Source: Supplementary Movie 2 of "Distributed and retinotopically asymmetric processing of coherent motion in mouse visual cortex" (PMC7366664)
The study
The authors use wide-field and two-photon calcium imaging through a cranial window in head-fixed mice, and ask how visual cortical areas and single neurons respond to coherent motion (many elements moving in one direction).

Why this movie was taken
It shows an example two-photon session. Transgenic mice (Emx1-Cre x ROSA-LNL-tTA x TITL-GCaMP6s) express the calcium sensor GCaMP6s in cortical excitatory neurons (brighter when calcium rises); layer 2/3 was imaged. A: the stimulus shown to the contralateral eye, a random dot kinematogram of black dots on gray, in which a changing percentage of dots (the coherence) moves in a common direction. B: the imaging plane in grayscale; the blue box marks one neuron, enlarged at lower right. C: stimulus coherence (gray, %) above and ΔF/F of the boxed neuron (red, %) below, both drawn over a 0-24 s axis. The visual area, motion direction and spatial scale are not stated for this movie.

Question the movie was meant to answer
How, if at all, does the activity of individual neurons relate to the motion coherence of the dots over time?

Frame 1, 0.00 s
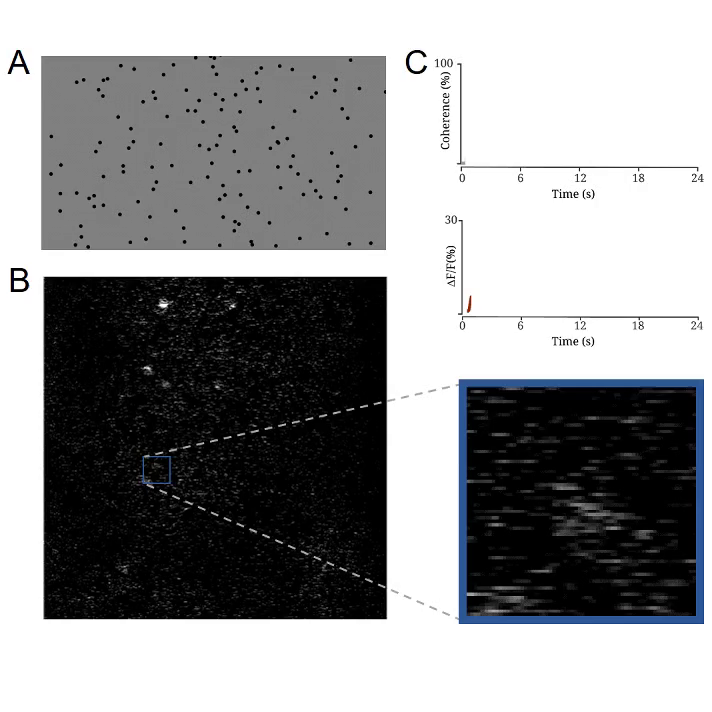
The tissue is layer 2/3 of mouse visual cortex, where excitatory pyramidal neurons receive visual signals relayed from the contralateral eye and exchange input with their neighbours. When such a neuron fires, voltage-gated channels admit calcium, which binds GCaMP6s and brightens the soma. In other work this sensor rises over roughly a hundred or more milliseconds and decays over about a second, so fluorescence is a smoothed, delayed proxy for spiking. Motion direction can only be read by comparing positions over time, and individual cortical neurons sample small patches of the visual field. Random dots moving incoherently drive local motion signals in all directions; raising coherence adds a shared direction without necessarily adding dots or contrast. The experiment asks whether a neuron's calcium follows that shared component.

At present the dots are scattered and the coherence trace has only just begun, near 0%, so the network is receiving contrast and probably local motion with little common direction. Most neurons are near the noise floor, as expected for sparsely firing layer 2/3, while a few somata already glow, through ongoing activity or high resting fluorescence. The boxed neuron is barely distinguishable; its ΔF/F trace shows only a short rise to about 5%, too little to separate from noise or spontaneous firing.

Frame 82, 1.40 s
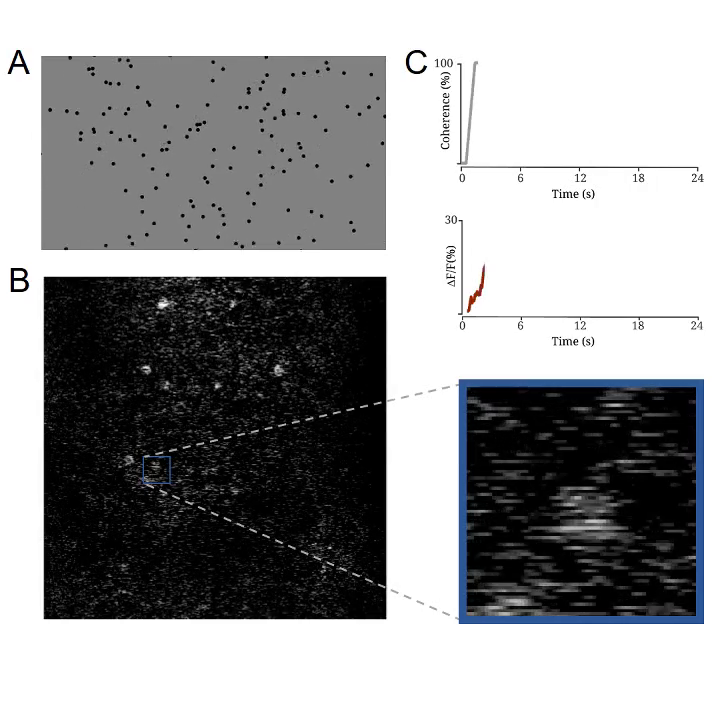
The boxed neuron is probably only now starting to fire more, after the dots have come to share a direction. The dots drift together obliquely upward, and drawn coherence climbs from near 0 to 100% in about a second before levelling off. The neuron's ΔF/F creeps up to about 8% during the ramp, then steepens to about 15% at its tip, while its soma is still a faint patch little brighter than before. This late acceleration could come from GCaMP6s accumulating calcium over successive spikes, or from a neuron that needs strong coherence before it fires briskly. The dots themselves become coherent about 0.6 s before the drawn trace says so, and the two traces have different endpoints, so their offset cannot be read as latency.

A few other neurons join in sooner: one soma well away from the box brightens through most of the ramp, and another just beside the box lights up once coherence is near its maximum, while cells that were already bright change little. Such sparse recruitment would fit direction-selective cells whose preference matches the shared motion, but one ramp cannot exclude spontaneous or arousal-linked activity.

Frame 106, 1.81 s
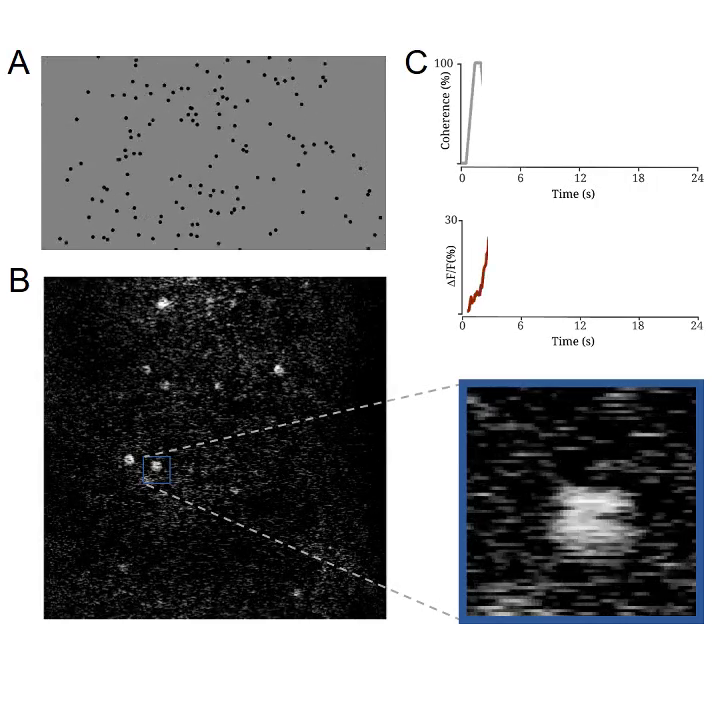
The boxed neuron is now probably firing strongly and repeatedly, loading its soma with calcium faster than pumps can clear it. Its ΔF/F climbs from about 15% to 24%, and the faint soma becomes a bright, well-defined cell body. Most of this rise comes while drawn coherence is held at 100%, so fluorescence is not an instantaneous readout of coherence. The slow binding and unbinding of GCaMP6s would sum calcium from successive spikes, although sustained or growing synaptic drive would look similar.

Drawn coherence has just begun to fall, to roughly 80%, and the displayed dots have already lost more of their shared drift than that, yet the neuron is still brightening. That fits sensor lag and motion that is still partly coherent, but the offset between stimulus and traces still prevents a latency measurement.

The neuron just beside the box started first and keeps brightening as the boxed one catches up, and a distant soma becomes visible late, while most of the field stays quiet. Shared direction preference or recurrent input could link the pair, but so could arousal. The coming fall in coherence will test whether the signal follows it down.

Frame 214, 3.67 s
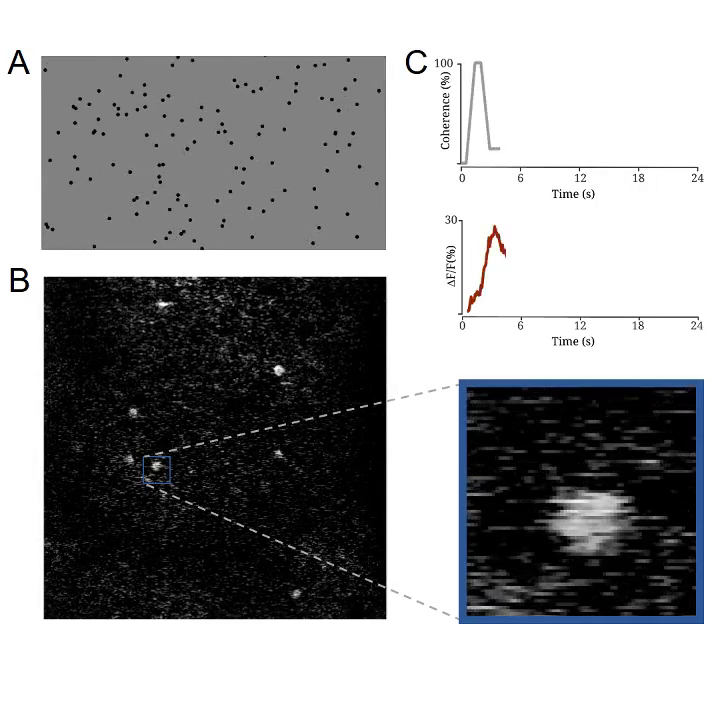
The boxed neuron has passed its calcium peak, and its firing is probably declining now that the dots have lost most of their common direction. Coherence falls to about 15% and then holds there. The soma keeps brightening through most of that fall, with ΔF/F topping out near 28%, then dims to about 19%. The signal therefore follows coherence down, but late and incompletely. At peak, new calcium entry is balanced by extrusion and buffering, so spiking may well have slowed earlier. GCaMP6s unbinds calcium slowly, which explains some of the persistence; residual firing to the weak coherent motion could explain the rest.

Other neurons keep mixed schedules. The cell beside the box fades before the boxed one, a bright distant soma stays bright, and two others emerge as coherence drops. Yet one soma far below the box brightens and fades almost in step with it. The mixture weakens a single arousal signal shared by all, but some cells may share the boxed neuron's drive; differing motion preferences or spontaneous activity could explain the rest.

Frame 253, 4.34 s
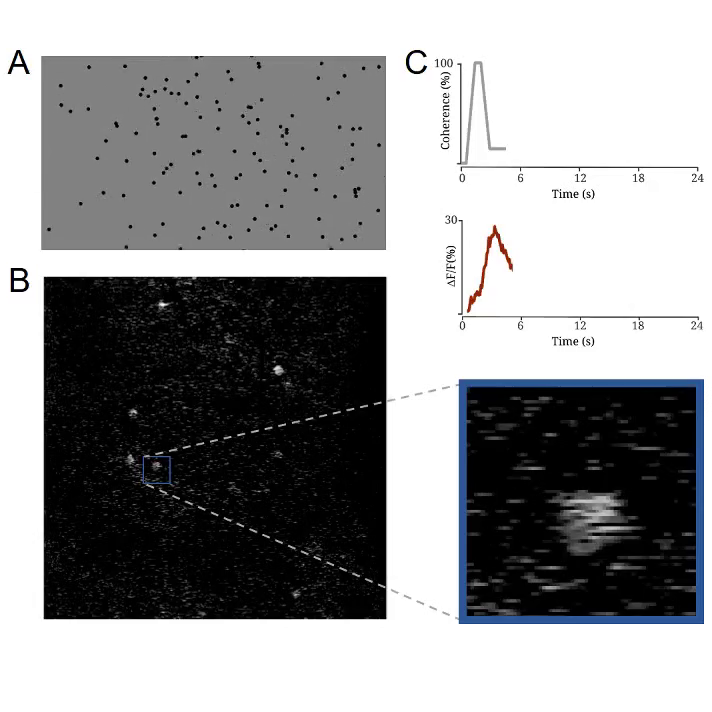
The boxed neuron is now clearing calcium faster than new spikes supply it, so its firing is probably well below the rate that drove the peak. Its soma dims steadily and ΔF/F drops from about 19% to 15%, roughly half its maximum, while coherence stays flat near 15%. Because the stimulus statistics did not change, this decline must partly be a delayed consequence of the earlier fall, carried by calcium extrusion and slow unbinding from GCaMP6s. Halving takes about 2 s on the trace, longer than this sensor's decay after a single spike in other work. Recovery from a large spike burst could explain that, as could sparse firing to the remaining coherent motion; adaptation may also contribute.

The dimming is shared by much of the field. Diffuse signal drops by about 40%, the bright distant soma loses roughly a fifth of its brightness, and several other somata that glowed earlier fade more. Only the neighbour beside the box holds roughly steady, so it does not simply track the boxed cell. A shared loss of visual drive, lower arousal or a slight depth shift could therefore contribute to the boxed neuron's decline.

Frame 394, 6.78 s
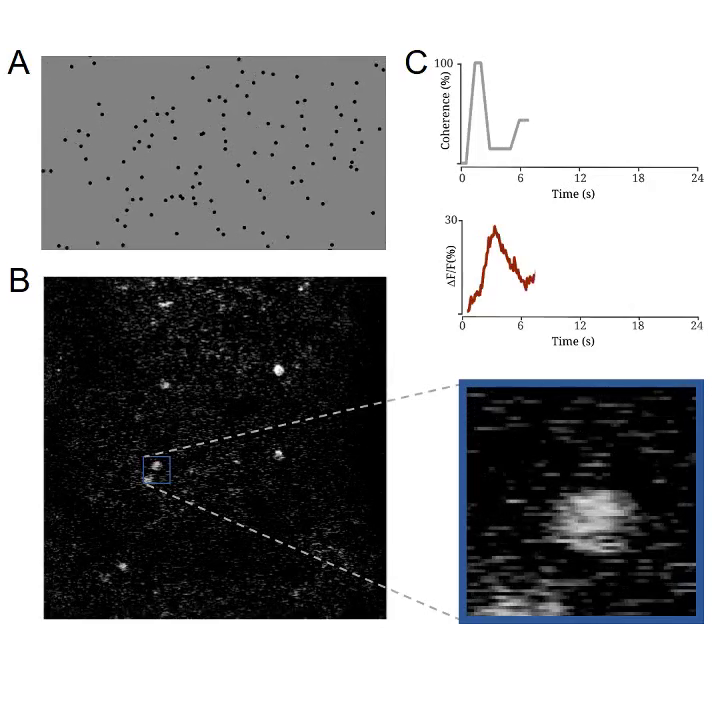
The boxed neuron is probably firing more again as the dots regain some common direction. While coherence stays near 15%, its soma dims further, consistent with continued calcium clearance. Coherence then ramps to about 45% and holds, and the soma re-brightens late in the ramp and through the plateau. ΔF/F, after a brief bump, bottoms near 8% and turns up to about 13%. This second rise supports coupling to coherence, but it is unfinished, so it cannot yet show whether the response is graded. The soma recovers more clearly than the trace, perhaps because neuropil signal or display scaling contributes.

Different neurons now share the active set: the neighbour beside the box and another nearby soma go dark, a cell at the box's edge and two others light up, and two distant somata strengthen. Diffuse signal also rises across part of the field, so a shared visual or arousal drive becomes more plausible again, although the cells that faded show it is not uniform.

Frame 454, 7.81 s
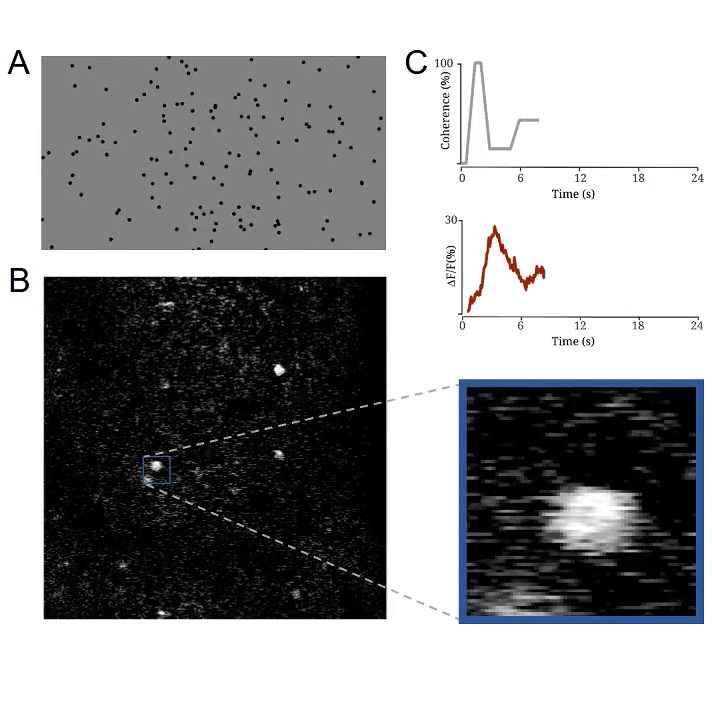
The boxed neuron is probably sustaining firing under steady, moderately coherent motion. Coherence holds near 45% throughout, yet its soma brightens progressively into a compact, evenly bright cell body. Continued calcium loading and GCaMP6s integration after the earlier ramp could produce this rise, as could growing recurrent drive or spontaneous firing. ΔF/F gains much less, reaching about 15% before slipping to 12-13%, so calcium entry and clearance may be near balance. The displayed image appears averaged over about a second and its brightest part is reaching the display ceiling, so the soma's brightness alone should not be read as firing rate.

The second response is so far about half the first peak at roughly half the coherence, suggestive of grading, but it began on residual calcium and the first hold was shorter.

The cell at the box's edge and two bright distant cells stay nearly level as the boxed neuron brightens, while the soma above the box and two others fade and two faint ones emerge elsewhere. This selectivity weakens the neuropil and shared-arousal explanations raised earlier, though differing motion preferences remain only a guess.

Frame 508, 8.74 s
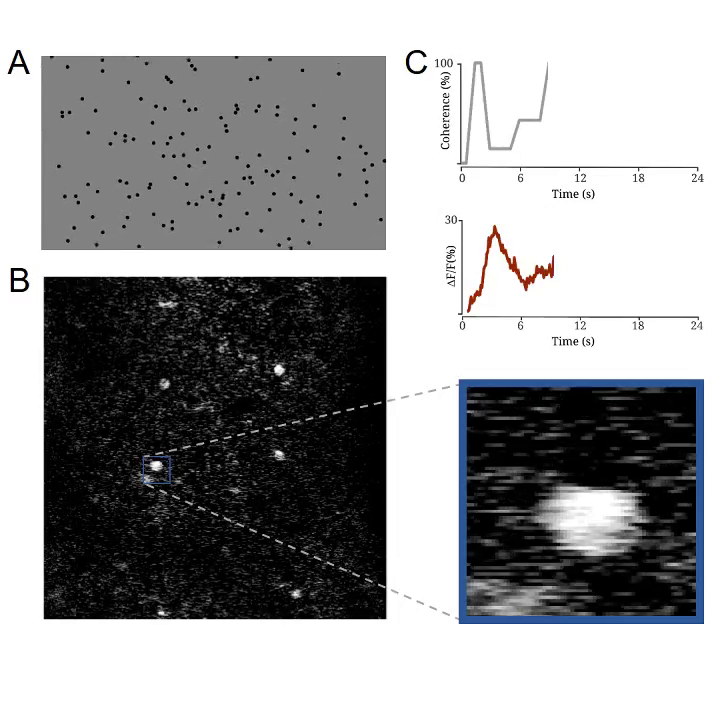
The boxed neuron is probably beginning a third response as the shared motion strengthens again. Coherence climbs from about 45% almost to 100% within roughly 0.8 s, and the soma becomes more uniformly bright, most clearly in the first half of the ramp, after which about a quarter of it sits at the display ceiling. Because it was already brightening during the preceding hold, some of this gain may be calcium still accumulating from that drive. ΔF/F mostly fluctuates around 12-15%, then jumps to about 18% at its tip. That last step is nearly vertical, steeper than GCaMP6s usually rises, so it could be noise until later points confirm it. A weak early rise would match the first ramp, where most of the increase came after coherence peaked.

A soma some distance above the box doubles in brightness, returning to the level it reached after the previous coherence rise, and another far below strengthens. Diffuse signal rises as well. The cell at the box's edge is unchanged, one other faint soma fades, and two bright distant cells change little. This selective recruitment fits shared direction preference, though spontaneous or arousal-linked activity remains possible.

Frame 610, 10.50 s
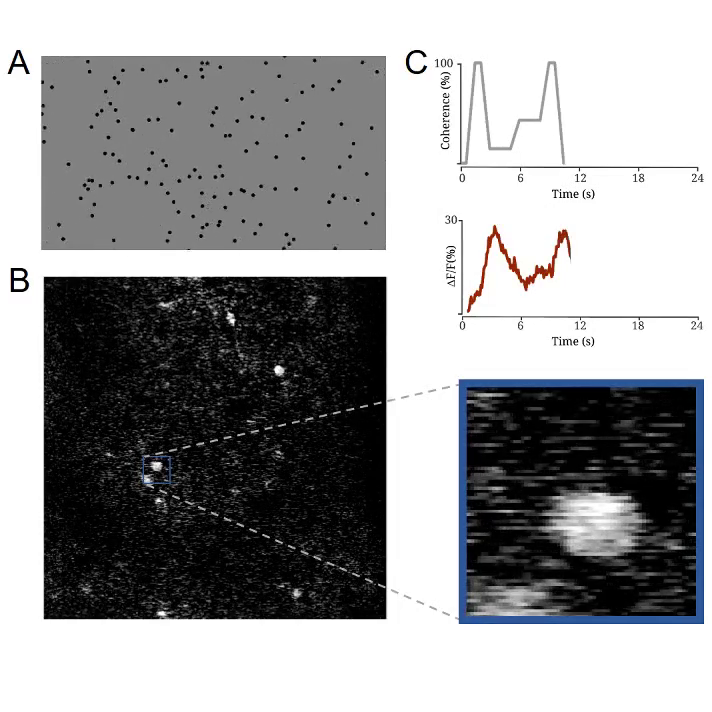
The boxed neuron has probably finished a third burst of firing and is clearing calcium again as the shared motion disappears. Coherence holds at 100% for about half a second, then falls to 0. ΔF/F climbs through the hold, confirming the step that earlier looked like noise, and peaks near 27% during the fall before dropping to about 18%; the soma dims late as well.

The two full-coherence peaks are similar and exceed the intermediate plateau, strengthening the case for a graded response. This peak started from about 13%, however, so its increment is roughly half the first; adaptation could contribute. The early decay looks steeper than before, perhaps because no coherent drive remains.

From the hold onward, the soma above the box and one level with it fade, taking more than a second to halve, which is slow enough to be ordinary calcium clearance. As coherence falls, one soma far above and another just below the box light up, while two distant cells hold. Differing motion preferences, delayed responses or spontaneous firing could explain this exchange; a slight depth shift cannot be excluded.

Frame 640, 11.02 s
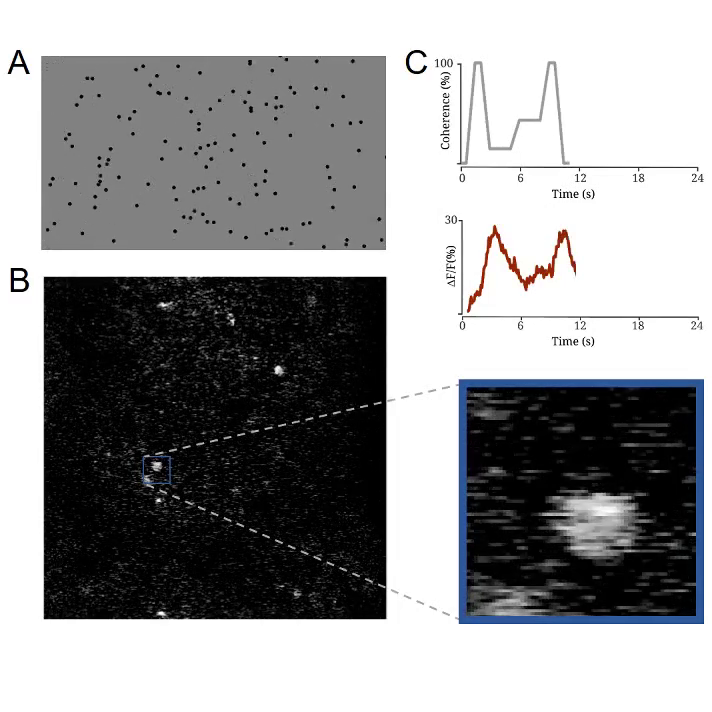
The boxed neuron is probably firing little now, so extrusion lowers its calcium and GCaMP6s unbinds without much replenishment. Coherence stays at 0 while the soma dims progressively, most clearly toward the end, and ΔF/F falls from about 18% to 13%. It has halved from its peak in just over 1 s on the trace, against nearly 2 s after the first peak, when coherence stayed near 15%. This supports the earlier suggestion that weak coherent motion sustained some firing then; a shorter spike burst or adaptation could also speed the decay.

The dots are still present and moving, so their contrast and local motion alone are not holding the signal up.

Several other somata also fade, including a distant one that had held steady, and diffuse signal weakens, while one soma far above the box brightens. Loss of shared drive could explain most of this, but lower arousal or a slight depth shift could contribute, so part of the boxed cell's dimming may not be specific to coherence.

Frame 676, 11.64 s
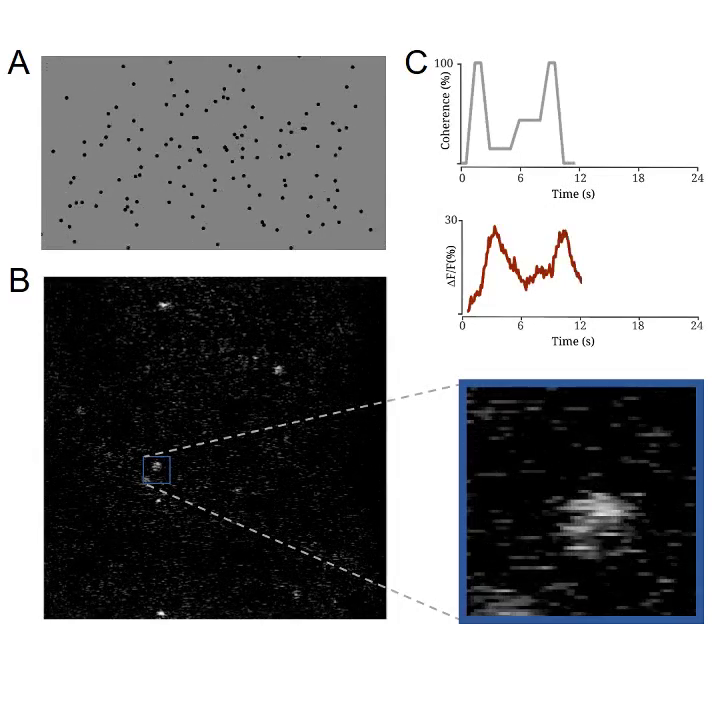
The boxed neuron is probably still firing little, so it keeps clearing calcium while GCaMP6s gives up its bound ions. Its soma dims steadily and breaks into patches as it nears the noise floor. ΔF/F falls only from about 13% to 10%, more slowly than the preceding drop from 18%, as expected when a calcium load decays roughly exponentially without strong new input. The signal remains above its starting level, so slow clearance or some spontaneous firing may still contribute.

Coherence stays at 0. Late in the interval the dots vanish briefly and a new scattered set appears. The boxed soma does not brighten, but any response to this contrast change may be too recent for GCaMP6s to show, so it is not yet a test of coherence specificity.

Cells just outside and at the edge of the box dim, as do two distant somata, while the topmost and lowest bright cells persist and a faint one emerges to the left. Reduced shared drive or arousal could contribute, but the persistent cells argue against a uniform loss of signal.

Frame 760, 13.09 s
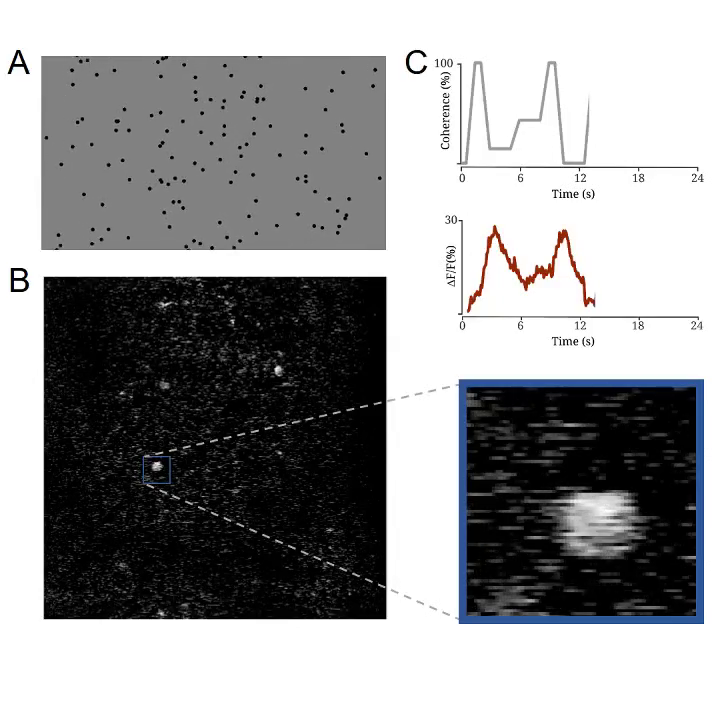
The boxed neuron first keeps clearing calcium, then probably starts firing again as the dots regain a common direction. With coherence at 0, its soma dims to scattered patches even after the new dot set appears, so that contrast change evokes no visible response in this short window. It re-brightens as coherence begins to rise, becoming a solid, bright cell body as drawn coherence passes about 50%. The shared drift is now obliquely downward, about 90° from the upward drift of every earlier ramp. This rise therefore strengthens the link to shared motion rather than to dots alone, and it shows the cell is not tuned narrowly to the first direction. A preference lying between the two, or broad tuning, would allow it.

ΔF/F lags behind the image: it drops from about 10% to 3% within a few tenths of a second, then stays near 4%. That drop is too steep for GCaMP6s unbinding, and together with the dot reset and changed direction it probably marks a join between two trials rather than calcium clearance.

The topmost and lowest bright cells fade, a soma above the box emerges again, and a distant one strengthens while diffuse signal rises. Drive by the new direction could contribute, as could the splice, arousal or a slight depth shift.

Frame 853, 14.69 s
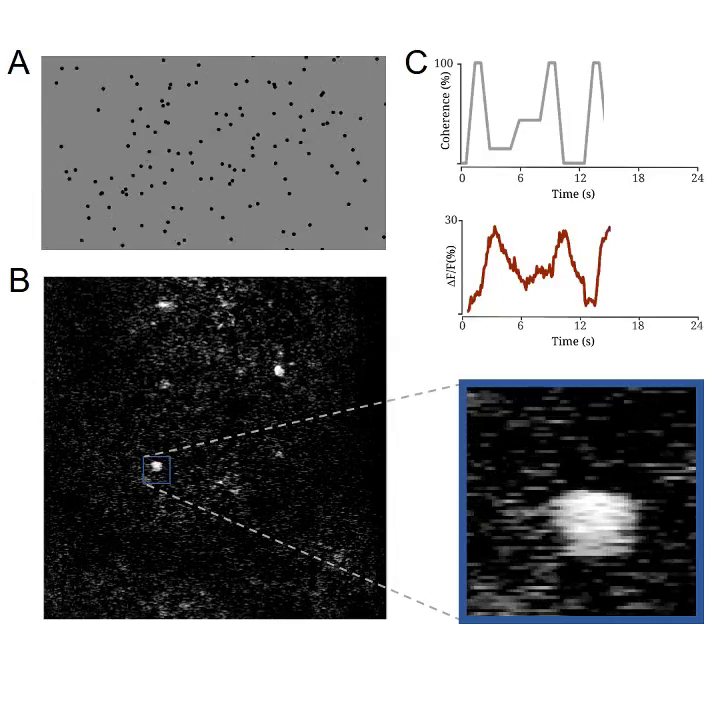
The boxed neuron is probably firing another strong burst, with calcium entry outpacing clearance until gains slow toward a peak. ΔF/F leaps from near 4% to about 23% as coherence completes its climb and holds at 100%, then creeps to about 27%, while the soma becomes nearly uniformly bright apart from a brief, slight dip. Coherence has since fallen to about 45%, yet the signal stays high, as at the earlier peaks, so stored calcium and slow GCaMP6s unbinding probably carry it past the stimulus.

All three full-coherence responses reach roughly 27-28%, although this one was driven by motion about 90° from the other two. For this cell, coherence seems to matter more than which of these two directions is shown, as expected if it is broadly tuned, prefers a direction between them, or saturates. This response started lowest on the trace, so its increment rivals the first, which weakens the adaptation suggested for the second, but the probable splice makes that starting baseline uncertain.

The brightest distant cell strengthens and the topmost soma re-brightens. The soma above the box brightens to a peak near the end of the full-coherence hold, then fades as coherence falls, much as it did around the previous full-coherence episode. One low cell fades while another near it strengthens, and a faint one level with the box rises late. Mixed motion preferences could explain this, but a slight depth shift or spontaneous firing could too.

